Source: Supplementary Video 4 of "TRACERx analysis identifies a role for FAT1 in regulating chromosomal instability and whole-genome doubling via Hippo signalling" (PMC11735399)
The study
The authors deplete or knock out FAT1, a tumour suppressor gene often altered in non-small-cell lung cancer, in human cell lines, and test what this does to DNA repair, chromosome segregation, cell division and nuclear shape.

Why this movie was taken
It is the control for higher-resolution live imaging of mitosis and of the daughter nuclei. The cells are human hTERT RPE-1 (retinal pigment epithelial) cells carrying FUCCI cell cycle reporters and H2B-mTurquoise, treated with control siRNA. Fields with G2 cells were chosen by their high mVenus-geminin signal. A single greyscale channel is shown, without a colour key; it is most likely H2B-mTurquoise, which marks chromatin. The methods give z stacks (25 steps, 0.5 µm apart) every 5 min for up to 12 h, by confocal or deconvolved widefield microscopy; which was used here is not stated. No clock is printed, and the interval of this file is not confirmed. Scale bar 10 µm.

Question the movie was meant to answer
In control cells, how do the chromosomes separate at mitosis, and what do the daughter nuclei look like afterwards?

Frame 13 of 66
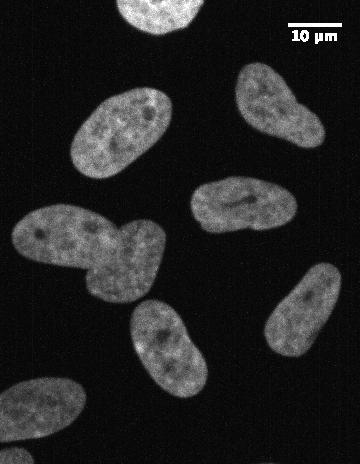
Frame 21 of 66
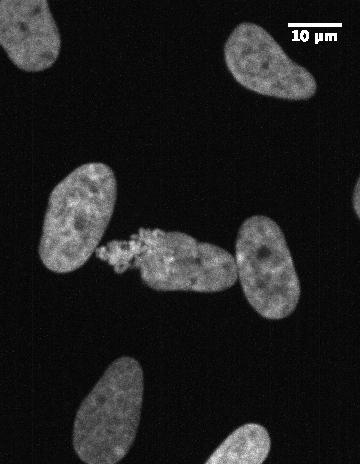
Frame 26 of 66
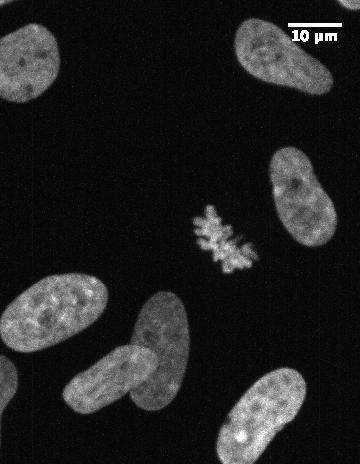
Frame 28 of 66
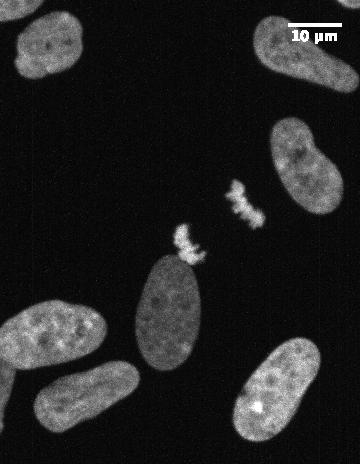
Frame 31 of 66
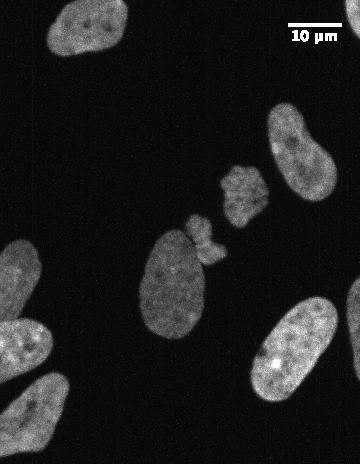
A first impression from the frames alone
Interphase neighbours crumple as the adjacent cell enters and leaves mitosis, then recover. Seen: the slot-bearing nucleus notches and becomes angular (13-19) just before its neighbour condenses. It is oval again by 23 and shows lengthwise streaks at 25-28. The dim nucleus goes from a smooth oval (31) to hollowed and scalloped (32-36), then is smooth again by 38-39. Its crumpling coincides with daughter envelope smoothing and, presumably, cell respreading. Both crumple on sides facing away from the dividing cell, so simple pushing does not explain it. Inference: rounding and respreading may change tension across the neighbour's cytoskeleton or adhesions, so that its spread area falls and its lamina slackens. Two events could be coincidence, because nuclei far from the division also deform. It matters here because nuclear shape is a readout for FAT1 loss, and a cell may look misshapen only because its neighbour divided.

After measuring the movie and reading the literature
Nuclei beside one dividing cell briefly shrink
Around a single cell division in one movie of control human cells, three neighbouring nuclei shrank by about a third and became creased (two were seen to smooth out, the third only began to), but neighbours in two other movies did not do this, so ordinary crowding or cell collision may be the cause.

What the claim most needs could not be done: there is one control mitosis at this resolution and no membrane or height signal. Where the effect could be looked for elsewhere, it was absent. In Video 5, 0 of 2 neighbours of a mitosis shrank. In Video 2 the one neighbour touching a rounded cell stayed oval by eye. Both are FAT1-depleted. Control Video 1 gave six usable nucleus-frames, none shrunken, from a test that never recovered a known case.

The deformation itself is real. Around this one division, 3 of 5 measurable neighbour observations lose 31-40% of projected area: 1 of 3 at entry and 2 of 2 at exit. The slot nucleus loses 35% (frames 12-20) and the dim nucleus 40% (27-35). Both crease and are then smooth again. A third nucleus, which the reader missed, lies beyond the far daughter; it loses 31% over frames 29-37, becomes knobbly, and only begins to recover before it leaves.

The reader's geometry is wrong. The dim nucleus's main hollow points at the nearer daughter, within about 12 degrees. The slot nucleus is notched mostly on its flanks. Simple pushing is therefore not excluded.

Several measurements weaken the case. Three other nuclei fall by about 12%, one of them with no mitosis beside it. Solidity and perimeter do not separate crumpled nuclei from a lobed bystander. Summed signal falls with area, so a taller nucleus is not proven. At entry the two cells were already converging, from 28 to 11 µm between centres, and the slot nucleus crumpled before its neighbour condensed, so a plain collision fits. The dim nucleus is smooth while still against the daughters, so proximity alone is not enough.

The best explanation is generic: surplus lamina folds when a cell is crowded, retracts or rounds (PMC10308086). The nearest known result, PMC13650492, shows reversible wrinkling with area loss on rounding in RPE1, and transient wrinkling as neighbours approach in MCF10A. What is left as new is the timing beside one mitosis. Searches found no such report.

The source paper's figure for these videos, Extended Data Fig. 8, and Fig. 6 and Extended Data Fig. 7 score dividing cells, daughters, and cell populations, not interphase neighbours. Keyword passages of the text and two supplements add nothing; Fig. 8 was not opened.

Seen: three shrinking nuclei beside one division. Untested: that the division caused it.

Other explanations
1) Direct pushing or pulling by the divider. FOR: the dim nucleus's hollow faces the near daughter; both measurable nuclei flanking the daughters shrink over f29-37. AGAINST: one mitosis; 1 of 3 neighbours at entry; 0 of 3 neighbours in other movies; no membrane seen. About 0.35, overlapping the best explanation.

2) Collision and turning of motile cells, unrelated to division. FOR: mother and slot cell converge by about 16 µm over 8 frames; the slot nucleus crumples before the mother condenses, then overlaps and passes it (f21-23); T26 changes shape with no mitosis beside it. AGAINST: does not readily explain two flanking nuclei shrinking together at exit. About 0.45 overall, higher for entry.

3) Loss of tension transmitted through adhesions (first reader's idea). FOR: compatible with shrink-and-recover and with T9, whose nucleus does not touch the daughters. AGAINST: its supporting premise, crumpling away from the divider, is wrong; no contact or tension measured. About 0.15.

4) Global osmotic, focus or display change. AGAINST: T3 and T12 stay within about 12% at entry, and T26 is stable over f31-36 at exit. Below 0.05.

5) Segmentation or overlap artefact. Some masks merge, but the creases are plain by eye. Below 0.03.

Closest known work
Nearest: PMC13650492 (opened). Same: reversible nuclear wrinkling with loss of cross-sectional area in live cells including RPE1; rounding precedes it and respreading reverses it; in low-density MCF10A wrinkles appear transiently as neighbouring nuclei approach and vanish as they part. Differs: triggers are trypsin, actin disruption or density; no dividing-neighbour trigger in the passages read; the low-density live result is MCF10A. What is left as new: only the timing beside one mitosis in unperturbed RPE-1.
PMC10308086 (opened). Same: surplus lamina area folds in rounded or partly spread cells. Differs: a model of nuclear shape, no mitotic neighbour in the passages read.
PMC4696517 and PMC7539203 (search openings only; not opened): mitotic rounding exerts force on surroundings; neighbour nuclei not mentioned there.
PMC4398973 and PMC5988567 (search openings only; not opened): cell collision and repulsion; nuclei not mentioned there.
Searches in checks found no report of division deforming a neighbour's interphase nucleus in titles or openings; full texts were not searched.

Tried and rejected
- Global change: not supported by bystanders, though T12, T10 and T26 each fluctuate by about 12%.
- Solidity and perimeter ratio as crumpling readouts: weak. Perimeter ratio reaches only 1.016, and lobed bystander T3 also reaches 1.016; T3 solidity at f14 (0.946) equals the slot nucleus's. Only projected area separated the cases.
- Watershed values for T20 (-47%), T13 from f21 and the dim nucleus at f24-26, f28-31 and f38 onward: discarded as merged or swapped masks.
- Video 1 near/far test: 10 candidate round cells, 6 neighbour frames from 2 tracks, 0 shrunken. Of 2678 far nucleus-frames 2.4% are below 0.8 of local baseline and 1.0% below 0.7, but the montage of extremes includes newborn nuclei and mislinks, so it is not a clean base rate. The test never recovered a known case, so its null counts for little.
- Video 5 T10 (f76-100): scalloped at stable area with no condensing cell beside it then. Scalloping alone does not mark a division; that cell is FAT1-depleted.
- A proper test (many control mitoses at 5 min against collisions without division, with membrane imaging) cannot be run on these files.

